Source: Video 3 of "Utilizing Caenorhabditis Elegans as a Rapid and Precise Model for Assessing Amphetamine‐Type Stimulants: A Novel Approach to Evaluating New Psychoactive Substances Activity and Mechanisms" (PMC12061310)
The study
The authors place the nematode C. elegans in solutions of amphetamine-type drugs and related compounds, and score its swimming to compare compounds, mirror-image forms and mutants.

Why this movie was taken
It is one of a set showing swimming worms in one drug each. Day-1 adults, presumably wild type (N2; not stated for the movie), are transferred to a 10 mM drug solution. The drug is unsure: the supplementary legend says methamphetamine (METH), the main text says MDA. In the methods, 8-12 worms are put in a glass spot-plate well holding 20 µl of 200 mM sucrose with 1% DMSO. Single panel, transmitted-light view with a blue cast; no fluorescent marker, and the colour reports nothing. The first frame shows no worms. Recorded continuously for 10 min and shown at 30x speed; about 2 s between distinct frames if the file spans the whole recording. No printed clock or scale bar.

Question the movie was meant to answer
How do the worms' posture and swimming movements behave over time in the drug solution, and do they differ between individuals?

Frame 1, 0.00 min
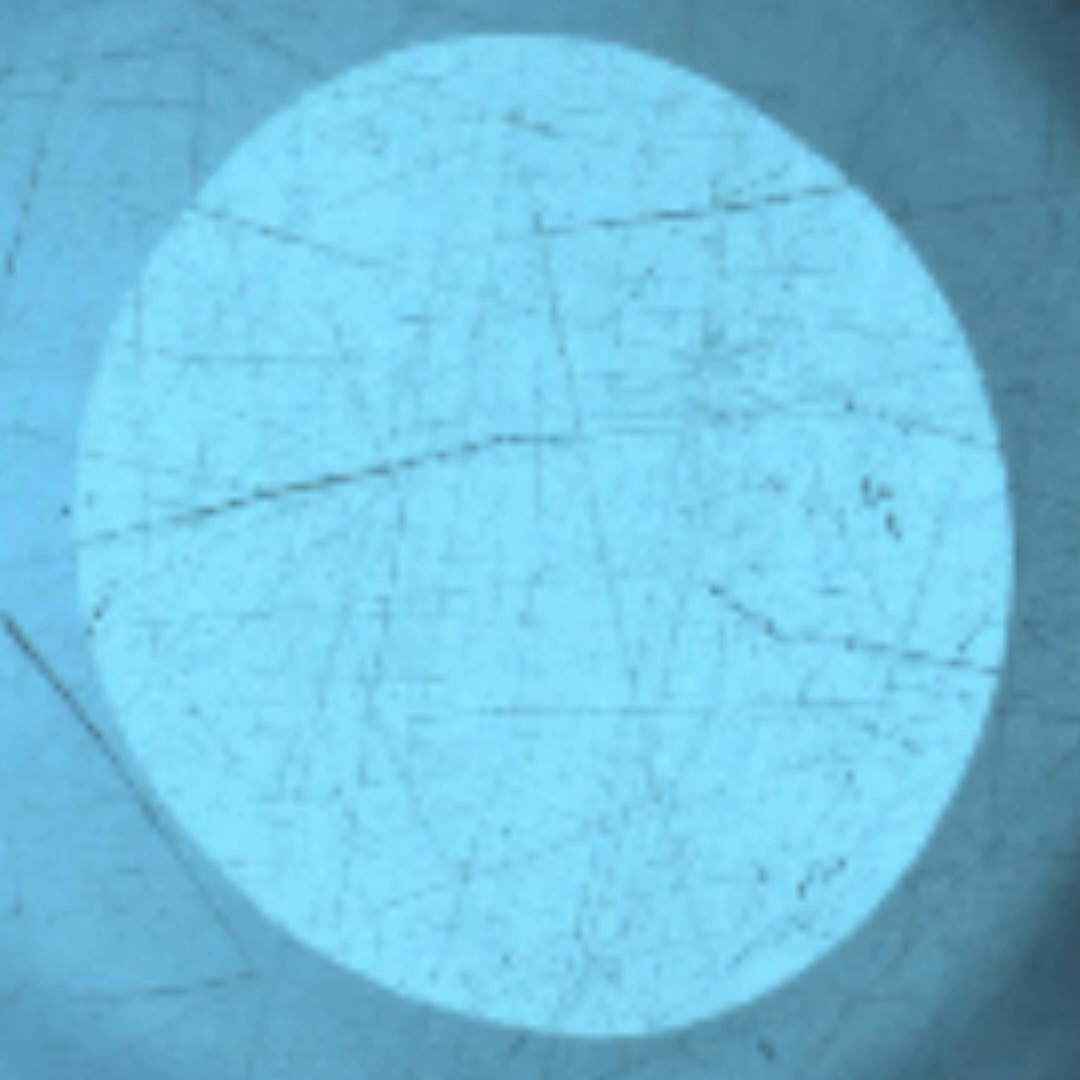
The system is the swimming circuit of adult *C. elegans*, but no animal is in the well yet. The bright disc holds only fixed scratches and specks, none with the smooth, tapered outline of a millimetre-long worm, so this frame gives no behavioural baseline.

In liquid, a healthy worm thrashes at roughly one to two bends per second. Cholinergic motor neurons contract body-wall muscle on one side while GABAergic neurons relax the opposite side, and the alternation travels along the body. Dopamine, from eight neurons in the hermaphrodite, tunes this rhythm. The transporter DAT-1 normally clears it; in other work, excess dopamine acts through the receptor DOP-3 on motor neurons and stops worms swimming (swimming-induced paralysis). Amphetamines can raise extracellular dopamine through DAT-1, and amphetamine has also been shown to act directly on the amine-gated chloride channel LGC-55.

The experiment asks whether 10 mM drug (METH or MDA; the sources disagree) slows, stops or distorts swimming, and how uniformly. The cuticle limits uptake, so the internal dose is probably much lower than 10 mM and rises over minutes. With about 2 s between frames, several bends could fall between images, so posture and displacement will be more reliable than bend rate.

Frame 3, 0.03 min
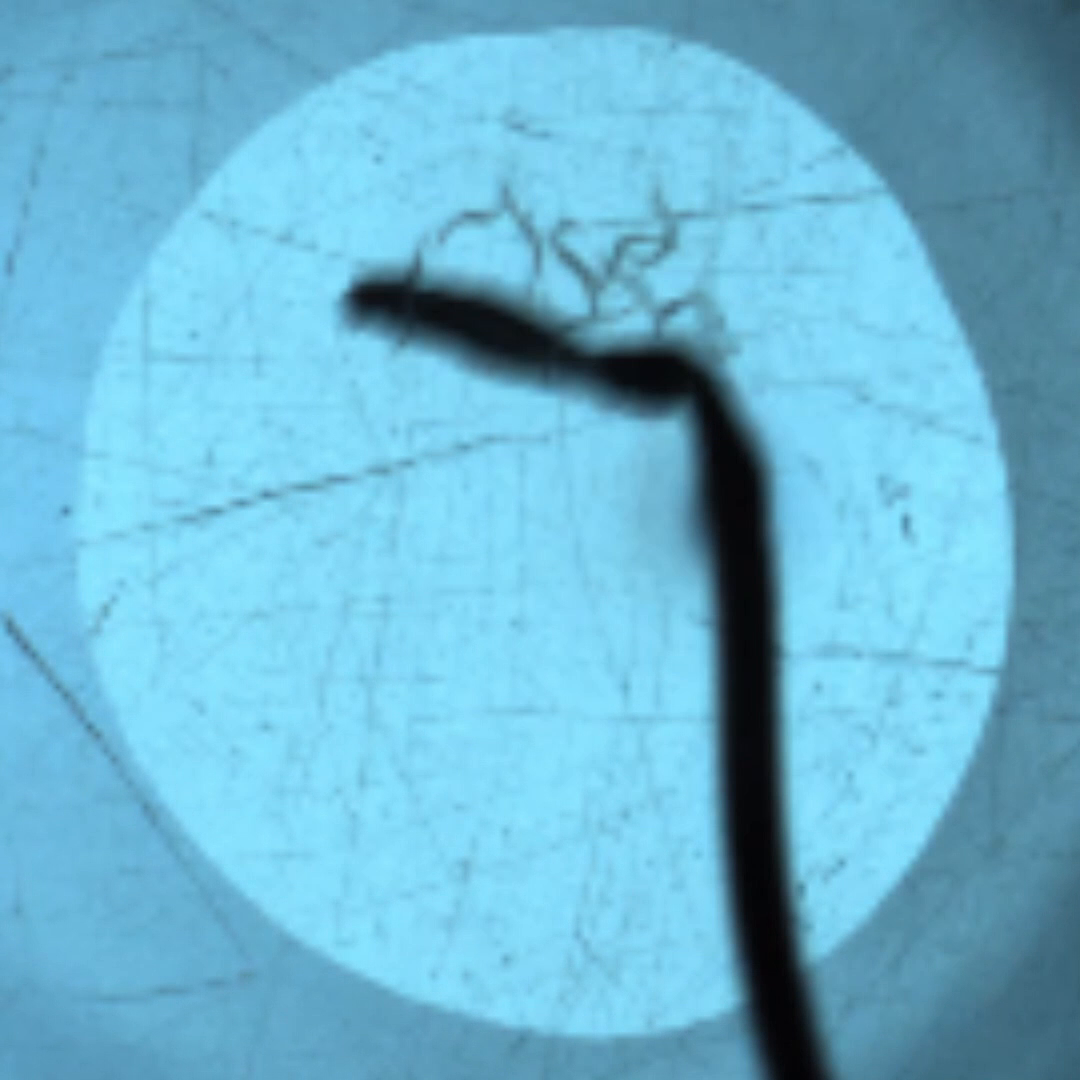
Adult worms enter the drug well, so their exposure begins about here. The dark, thick shaft is the transfer pick, and a cluster of thin, curved bodies lies beside its bent tip. They overlap too much for a sure count.

Several bodies are arched or sharply bent rather than limp and straight, so their muscles are probably contracting on one side, as in thrashing. Crowding and being pushed off the pick could also fold them, and a single frame cannot show rhythm.

These postures are best treated as a near-baseline: after seconds at most, little drug has probably crossed the cuticle or been swallowed. The worms have also just moved from a surface into liquid, which by itself triggers a gait switch. In other work, serotonin promotes the change from crawling to swimming, and dopamine the reverse, so a drug that releases amines could disturb this transition as well as the later rhythm.

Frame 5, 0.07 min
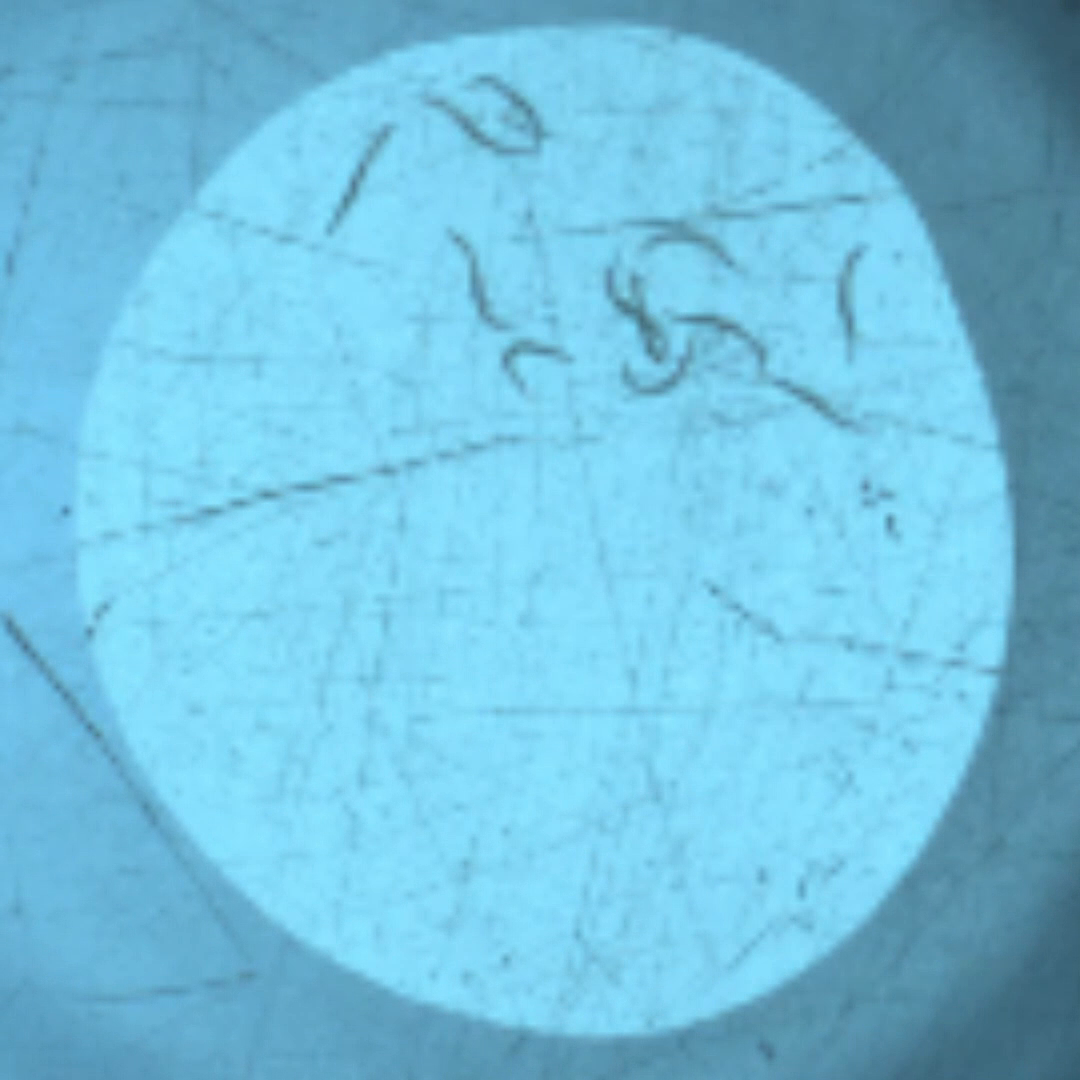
The worms are now free in the drug and most are probably swimming. With the pick gone, about ten to twelve separate bodies can be made out, in line with the planned 8-12, though a few still overlap near the drop-off site. Several hold one smooth C- or hook-shaped arc, one has a shallow S, and a few are almost straight.

This mix fits unsynchronised thrashing. In liquid, the low load lets one long bend span most of the body, so a worm caught at full stroke looks like a C and one passing between strokes looks nearly straight. Faint doubled outlines beside some arched worms suggest bodies moving between blended frames.

The worms have spread out within about 2 s, but flow from the withdrawn pick could have carried them, so spreading alone does not prove propulsion. No worm is yet clearly paralysed or coiled by the drug; a straight body must stay straight over later frames to count as that.

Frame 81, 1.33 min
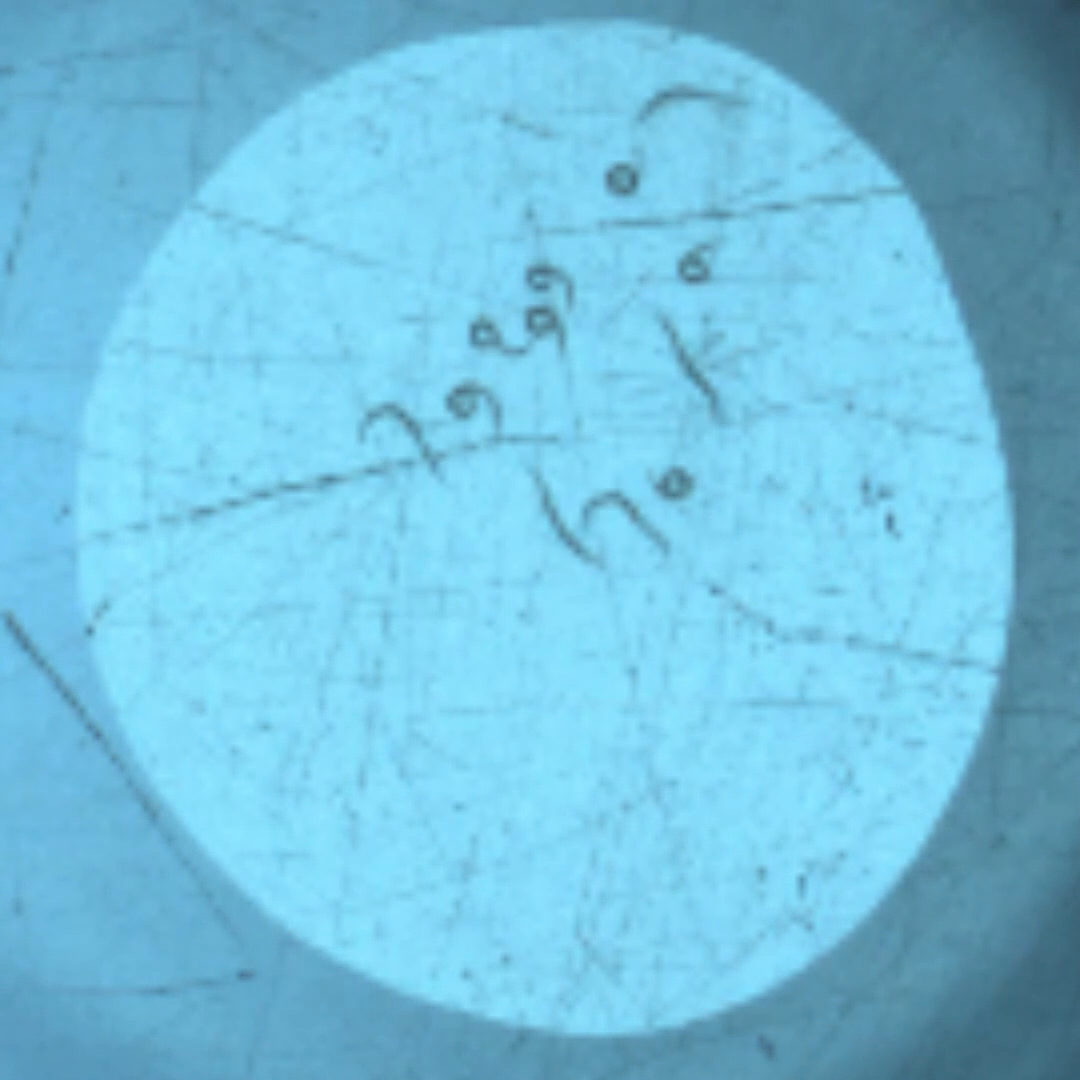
Over the first minute of exposure, more than half of the worms switch from whole-body bending to tight coiling. The first small loop appears near the drop-off site by 0.27 min, about 14 s after entry, and by 0.70 min about seven animals are coiled. They then stay almost in place to 1.33 min, so these are held postures rather than swimming strokes. Most curl only one end and leave the other trailing, whereas two are nearly closed rings; one ring formed from a tailed coil, so curling can spread along the body. Movement falls with it: the share of the worms' outline that shifts within 2 s drops from nearly two-thirds to about one-third.

A worm lies on its side and bends dorsoventrally, so a held coil needs sustained shortening of the dorsal or the ventral muscle; alternation between those sides has probably failed locally. The onset is quicker than in *dat-1* mutants, which take about two to three minutes to stop swimming (PMC3411251). A high drug dose, a direct action on amine-gated channels or a fast sensory reaction could each explain that. In other work, wild-type worms do not become paralysed in 200 mM sucrose alone (PMC5972276), so sucrose is an unlikely cause, but DMSO still needs a control. About five worms still change shape and position, showing clear individual differences.

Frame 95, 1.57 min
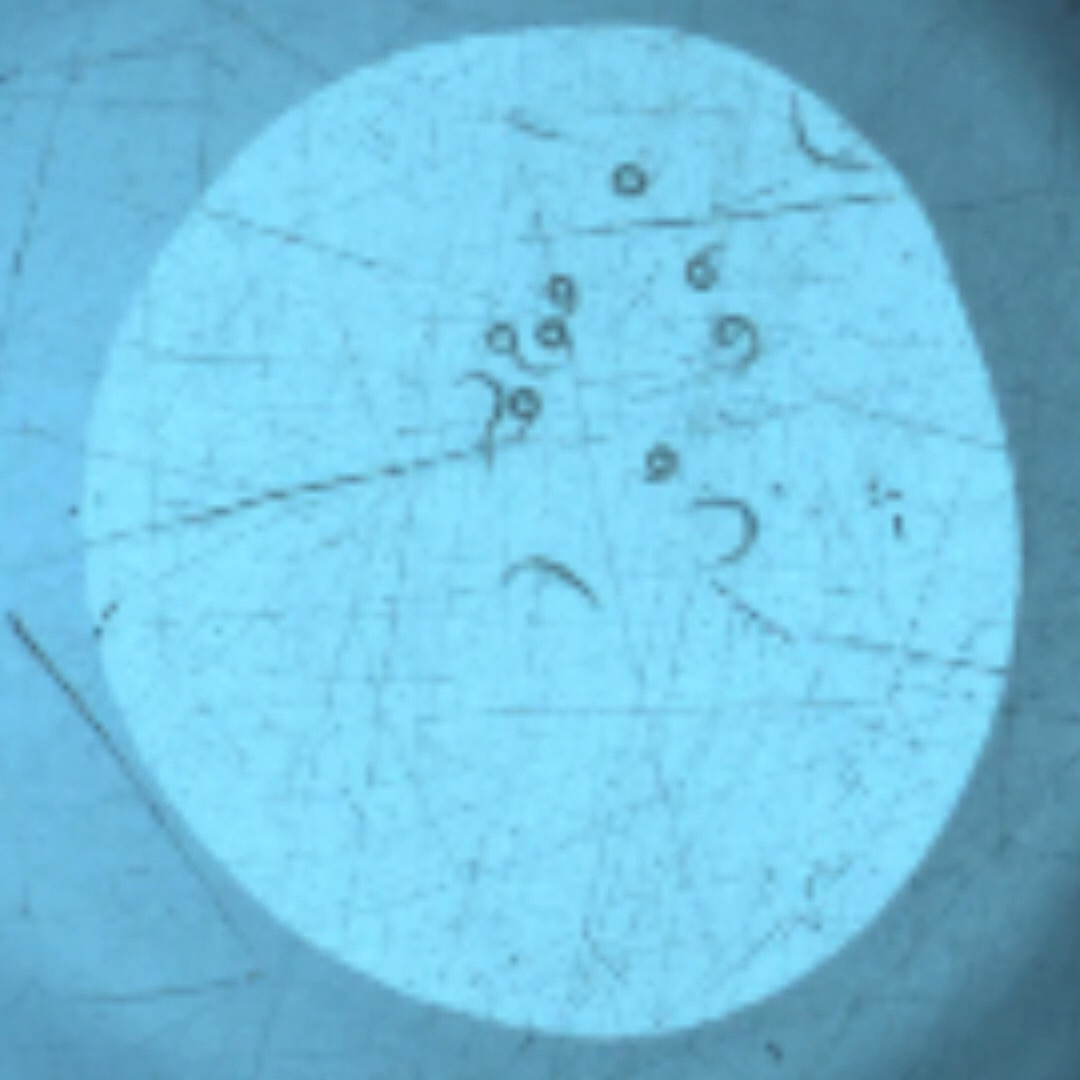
The coils formed in the first minute are being held, while five of about twelve worms keep bending. One of these swimmers goes from a C to S shapes, then by 1.53 min hooks one end tightly and by 1.57 min curls nearly its whole body into a loose spiral. Its bend probably deepened without the opposing muscles pulling it back, but one frame cannot show whether it will hold, so this may be an exaggerated stroke rather than a new coil.

The seven established coils persist for all 14 s, when a normal swimming half-stroke lasts about a third of a second (PMC3969370), so the muscle on one side is staying contracted. Two have drawn in their trailing ends, one becoming almost a ring, as if the contraction were spreading along the body. Two coils shift after swimmers touch them, so that movement is probably passive; neither uncoils on contact.

The remaining swimmers still bend to both sides: one flips from a U to the opposite arch within about 2 s, and another has reached the well edge. Dorsoventral alternation therefore survives in them. Staggered entry into coiling would fit individual differences in uptake or sensitivity around a threshold, though this movie cannot separate the two.

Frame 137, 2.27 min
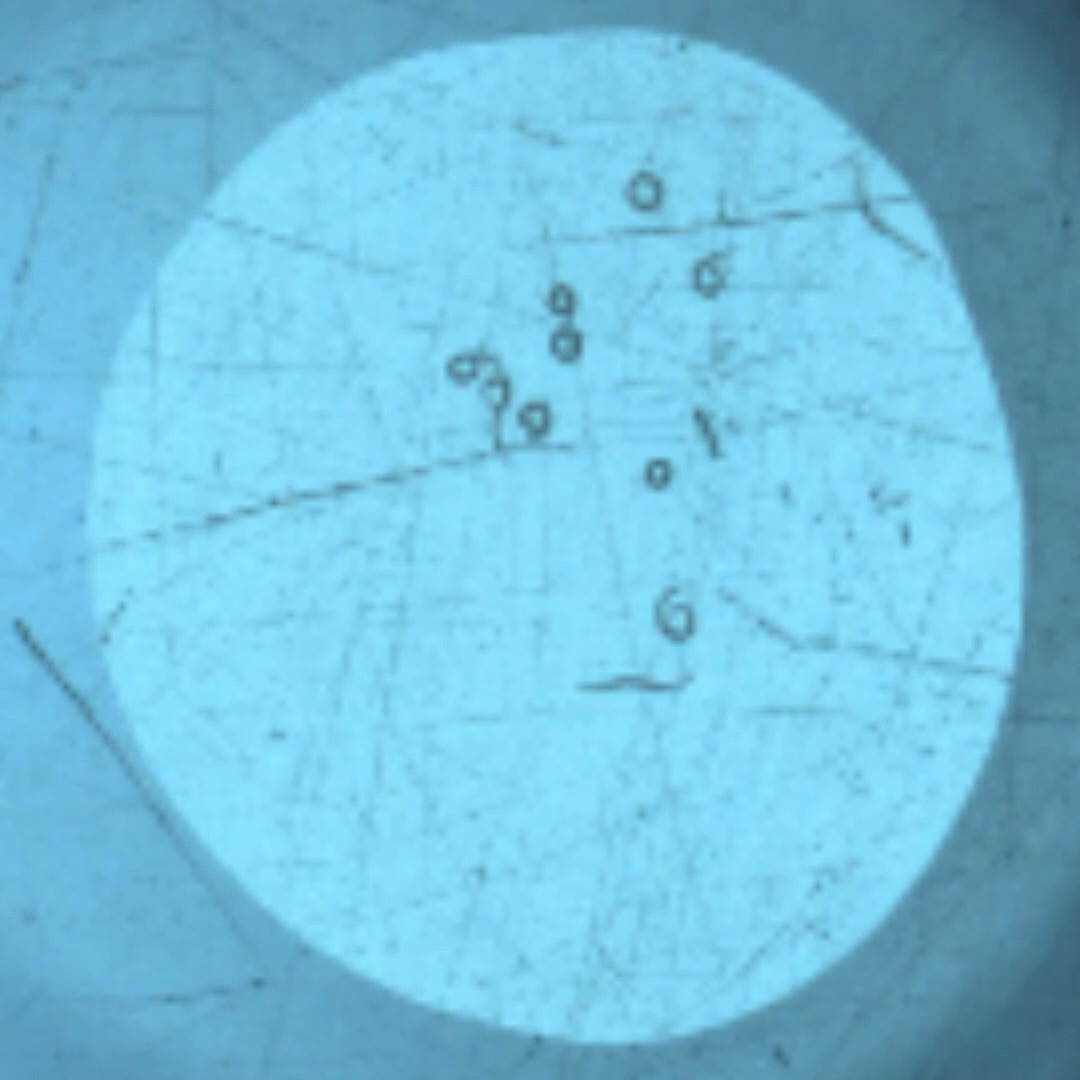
Individual worms now split into held coilers and fast cyclers, so dorsoventral alternation weakens to different degrees rather than failing all at once. The worm that had just spiralled opens within 2 s into an arc and an S, then passes repeatedly between rings, hooks, J and S shapes, closing into a near-ring at least four times by 2.13 min. S shapes need contraction on both sides at once, so its opposing muscles are still driven; what it has lost is the limit on each bend. It ends as a short, dark streak, probably folded or tilted out of plane.

A neighbouring swimmer does appear to settle, going from a C to a tailed coil between 1.73 and 1.80 min and keeping a loop through 2.27, even while another worm swims across it. Six older coils barely change.

The seventh older coil holds its curled end while its free tail swings and bends, so active bending persists in part of the body. A worm beside it repeatedly hooks one end but still moves. Local imbalance in motor drive fits this better than whole-body paralysis. Only two worms, one at the well edge, still bend freely without coiling.

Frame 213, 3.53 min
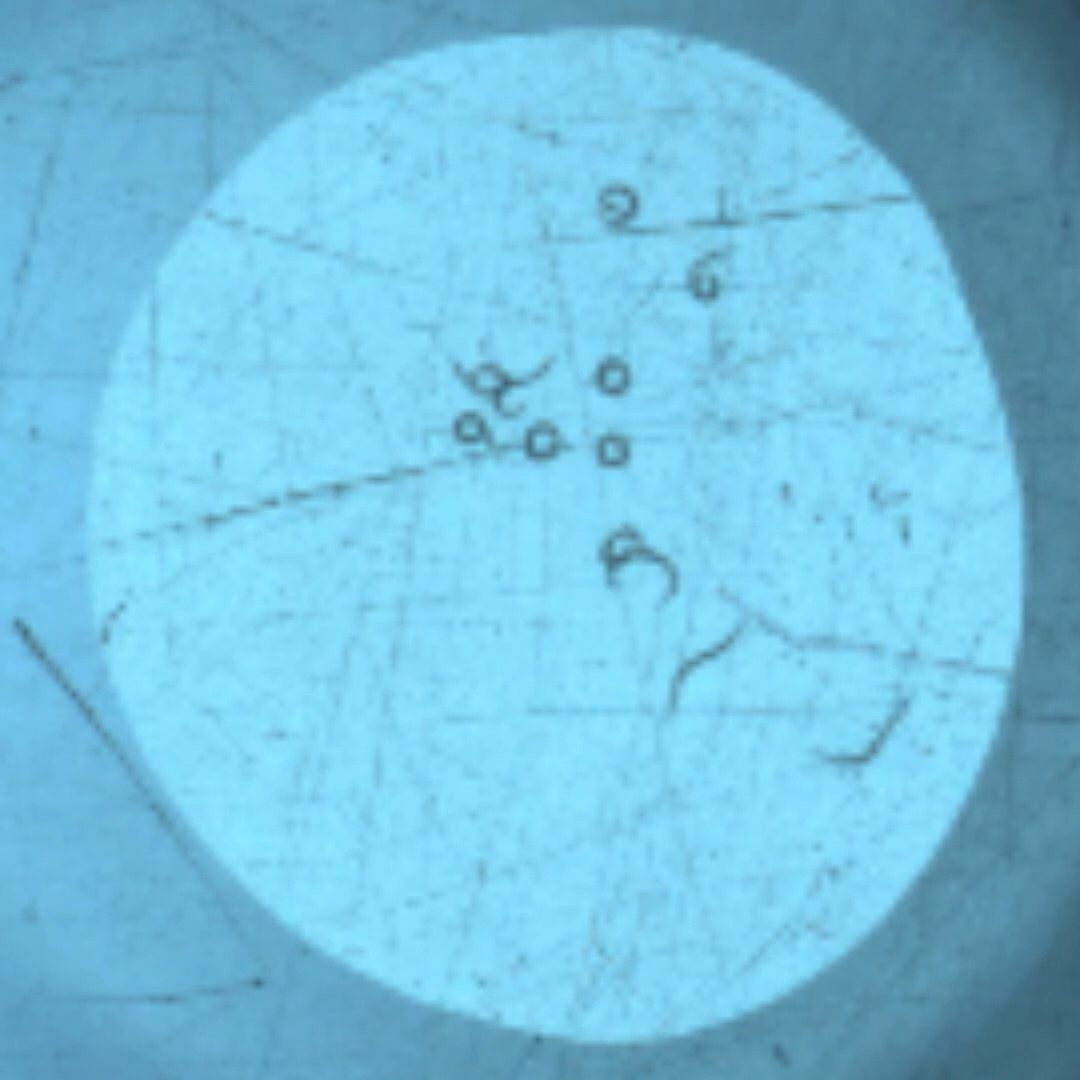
Even coils held for two minutes can open, so the contraction on one side can let go. One of the paired worms, coiled until 2.90 min, opens into a wide arc by 3.12 and moves onto a tailed neighbour by 3.32, while that neighbour loosens into a hook. The first worm then alternates between an S-like curve and a ring by 3.43 before straightening again at 3.47. The other paired worm opens to a C at 3.32 and is probably the closed ring at 3.53. Opening to a C could be passive recoil of the stretched cuticle once the muscle relaxes; the S-like and straightened shapes are better evidence that the stretched side can still contract.

Overall, coiling still dominates. About seven worms hold rings or tailed loops, and those lower in the group alternate between hooks, spirals and wide circles. Only two swim freely, one following the edge before turning inward. Their persistence argues against uniform paralysis. In other work, about a quarter of dopamine-transporter mutants also resume swimming briefly after paralysis, for some 6 s at a time (PMC3411251), so release in bouts does not rule out dopamine. Fluctuating dorsoventral imbalance or partial adaptation to the drug could explain the uncoiling.

